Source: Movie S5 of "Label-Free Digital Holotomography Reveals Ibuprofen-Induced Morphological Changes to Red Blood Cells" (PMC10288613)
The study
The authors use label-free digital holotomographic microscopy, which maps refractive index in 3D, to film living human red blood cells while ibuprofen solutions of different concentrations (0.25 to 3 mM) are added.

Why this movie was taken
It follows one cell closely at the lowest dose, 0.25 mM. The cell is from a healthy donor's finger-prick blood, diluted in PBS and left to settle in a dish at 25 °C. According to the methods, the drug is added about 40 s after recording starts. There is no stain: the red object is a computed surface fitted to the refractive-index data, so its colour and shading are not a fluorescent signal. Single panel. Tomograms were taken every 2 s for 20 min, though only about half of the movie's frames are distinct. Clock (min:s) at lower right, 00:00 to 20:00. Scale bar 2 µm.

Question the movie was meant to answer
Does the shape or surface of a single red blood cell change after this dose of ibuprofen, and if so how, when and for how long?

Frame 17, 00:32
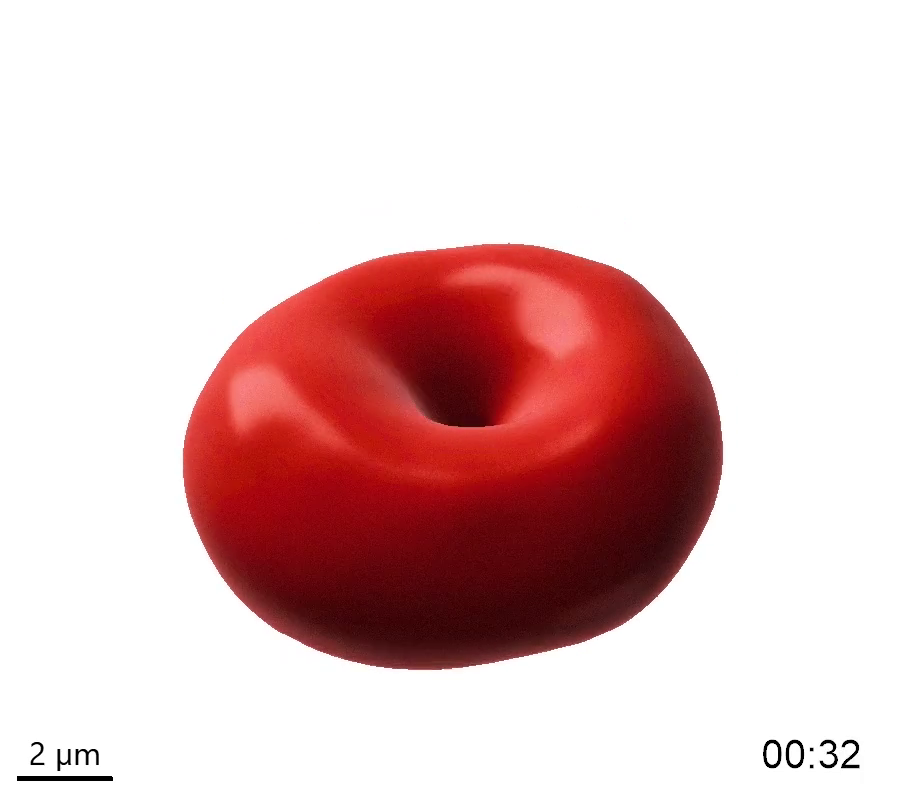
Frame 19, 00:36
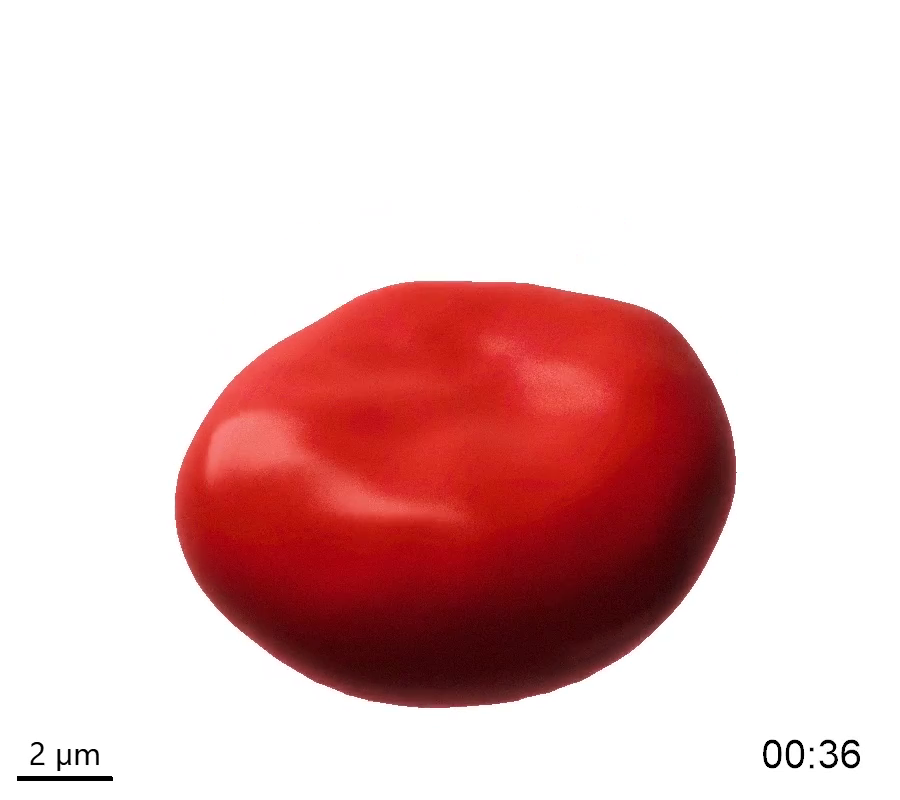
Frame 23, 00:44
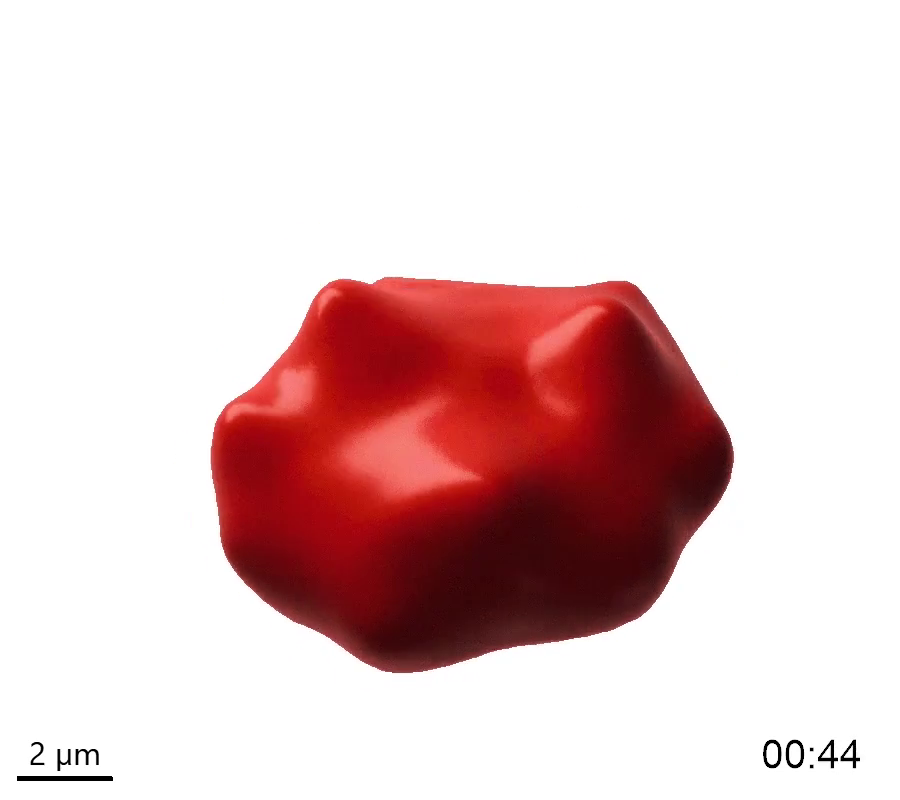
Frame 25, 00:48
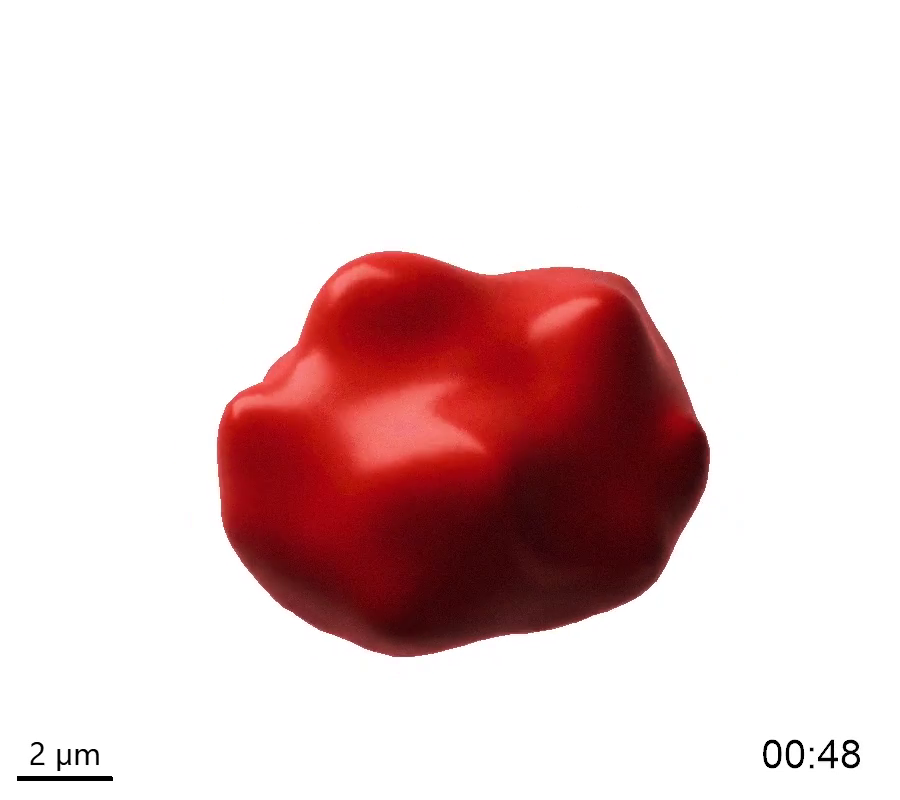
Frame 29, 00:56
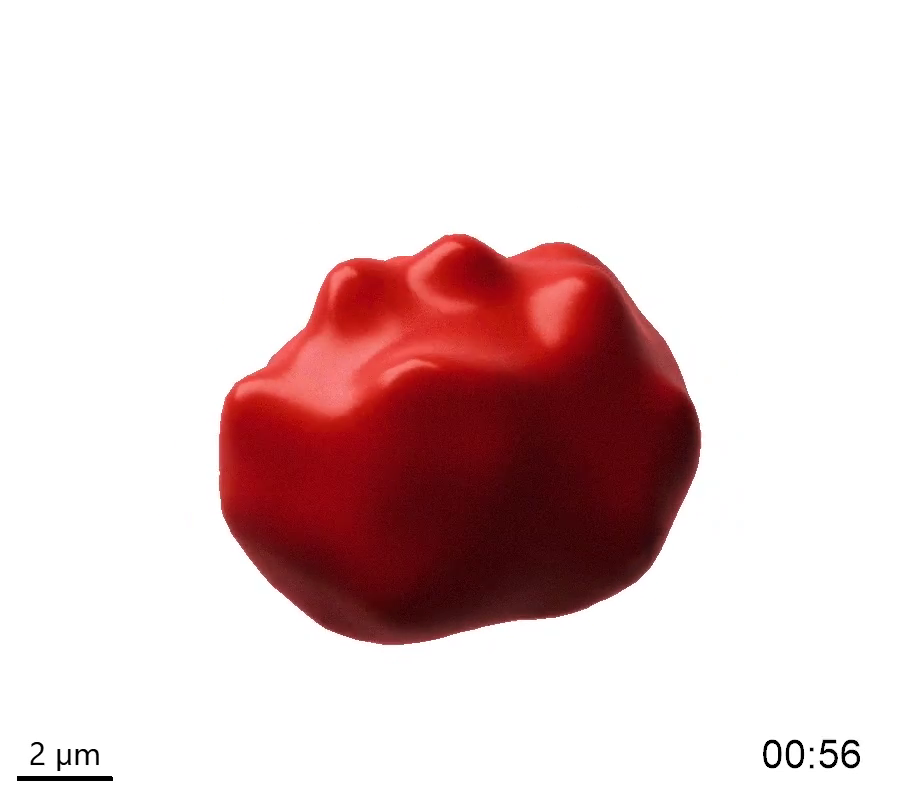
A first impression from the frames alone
The cell recovers to the flat intermediate it passed through at 00:36, not to its starting discocyte. Seen: the plateau cell is about 5% wider than at 00:00. It has a flattened far rim, a lower lobe at one side and a shallow hollow. This closely resembles the smooth, flattened disc at 00:36, just before bumps formed, and differs from the deep-dimpled disc at 00:00. The plateau holds for more than ten minutes. Known: bilayer-couple and skeleton models describe a flattened or irregular disc at small outer-leaflet excess, before spicules. Inference: the cell may be parked at a defined early point on the same path by residual asymmetry, as expected if ibuprofen reached a lower but non-zero net outer-leaflet excess. A randomly damaged resting shape would have no reason to match the outbound intermediate. The cell also does not overshoot into a cup, so inner-leaflet expansion has not come to dominate.

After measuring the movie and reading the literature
Red cells recover to a halfway shape
In one field given a low dose of ibuprofen, all four dimpled red cells that lost their bumps stopped at about the wider, shallower disc they had shown just before the bumps appeared instead of returning to their starting shape; why they stop there was not tested.

The cause of this effect is untested: no washout, no tablet-vehicle or PBS control and no tomogram files are available, and the one dose prediction I could check went against simple leftover drug.

What is seen. A red cell given 0.25 mM ibuprofen crenates, smooths, and ends wider and shallower than it began. Its 20:00 view is closer to 00:36 (r=0.89) than to 00:00 (r=0.72), though not identical; baseline repeats give 0.96-0.98. Width stays about 4-5% above baseline.

One frame taken during injection is thin evidence, so I used the field movie at that dose, which shows raw refractive index in ten cells. In all four initially dimpled cells that end smooth, diameter and dimple depth at 20:00 nearly equal the cell's own 00:36 values, for example 7.44, 8.30 and 8.25 um at 00:00, 00:36 and 20:00. Overall 7 of 10 cells match 00:36 best among outbound frames; the other three keep spicules and match 00:40. The cell's own 00:36 image beats every other cell's in 10 of 10. Distances still exceed noise in all ten.

The 0.5 mM field replicates only weakly: 6 of 10 match 0:32 best and 4 of 10 the earlier 0:28. Cells at 1 mM stay crenated. A second 0.25 mM field in Fig S4 has no spike or lasting widening, and mean thickness in the first returns nearly to its start. The claim therefore covers one field.

The source paper calls the final cell normal, yet reports diameter 7.39 to 7.87 um and S/V 1.36 to 1.28 and plots a 36 s spike close to the plateau. It does not connect them in the passages I read.

Why cells stop there is inference. A small lasting outer-leaflet excess fits the known stomatocyte-discocyte-echinocyte scale (PMC6474605) and some echinocytes persisting at 1.5 h. Against it, the higher dose leaves no larger shift and recovers sooner. The main rival is a lasting effect of adding fluid: water leaves a small permanent widening, but keeps the dimples. A reset resting shape fits equally well without washout. Volumes are unreliable, because apparent haemoglobin content jumps about 6% in seconds.

New here is only the same-cell match between final and pre-crenation shape; it modestly corrects 'full recovery' and belongs to a familiar shape sequence.

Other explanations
(1) Lasting effect of adding fluid (dilution, protein loss, pH, excipients, swelling), with drug crenation passing over the top: about 30%. SEEN for: ddH2O control keeps a small step, diameter about 7.2 to 7.3 um, volume about +4%, sphericity 0.82 to 0.85; dimple change similar at both ibuprofen doses. Against: dimples and lopsided rims persist in water to 10 min, and that step is smaller than the +0.2 to +0.8 um in cells 3, 5, 7, 9. PBS vehicle untested.
(2) Reset lipid asymmetry or skeletal resting shape: about 20%. For: steady plateau. Against: nothing measured; untested without washout.
(3) 00:36 frame distorted by motion, defocus or thresholding, so the match is partly accidental: about 10%. For: displacement at that moment; apparent Hb content jumps 33.5 to about 35.6 pg within seconds and stays 34.6 pg on the plateau, which is not physical, so volumes are biased. Against: sharp outlines in all ten raw cells, cell-specific pattern (10/10), 0:32 displaced yet dimpled, survives brightness normalisation.
(4) Full return to the start, as the paper words it: rejected for cells 3, 5, 7, 9 by shape and by the paper's own diameter and S/V. It is not rejected for every measure: mean thickness in field 1 at 0.25 mM does return to about its starting value (about 3.2 to 3.3 um).

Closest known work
PMC10288613 (source, opened, passages): same cells and the incomplete return is plotted; it calls the result normal and does not compare it with the 36 s shape. PMC6474605 (opened, passages): bilayer-couple/skeleton model of the stomatocyte-discocyte-echinocyte sequence, shape set by leaflet area difference; echinocyte I is a disc with undulations at its rim. Same framework; no drug time course or recovery. PMC11854928 (opened, passages): saponin-induced shape change, notes discocyte-echinocyte-stomatocyte changes are reversible; no same-cell test of where recovery stops. PMC9132841, PMC12628744, PMC6930264, PMC10813235: search openings only. LEFT AS NEW: the same-cell comparison showing that final shape matches the cell's own pre-crenation shape, in one field. Seven searches of the open subset found no older amphipath-redistribution papers, so absence is weak evidence.

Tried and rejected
Displacement alone as cause of the 00:36 flattening (00:32 displaced, dimple intact). Global brightness drop as cause of the match (survives normalisation). Any smooth disc would match (own 00:36 beats other cells' in 10/10; own baseline wins only 5/10). Dose-dependent residual: looked for, not found. Exact identity with 00:36: rejected, distances exceed noise in 10/10. Clean replication at 0.5 mM: not obtained, 4/10 best match 0:28 and some cells are already crenating at 0:32. Positive check that the method can give another answer: at 1 mM the end shape matches the crenated 1:08 frame in at least the first eight cells printed and 10/12 by unnormalised distance. A scale bar first counted as a cell was removed.

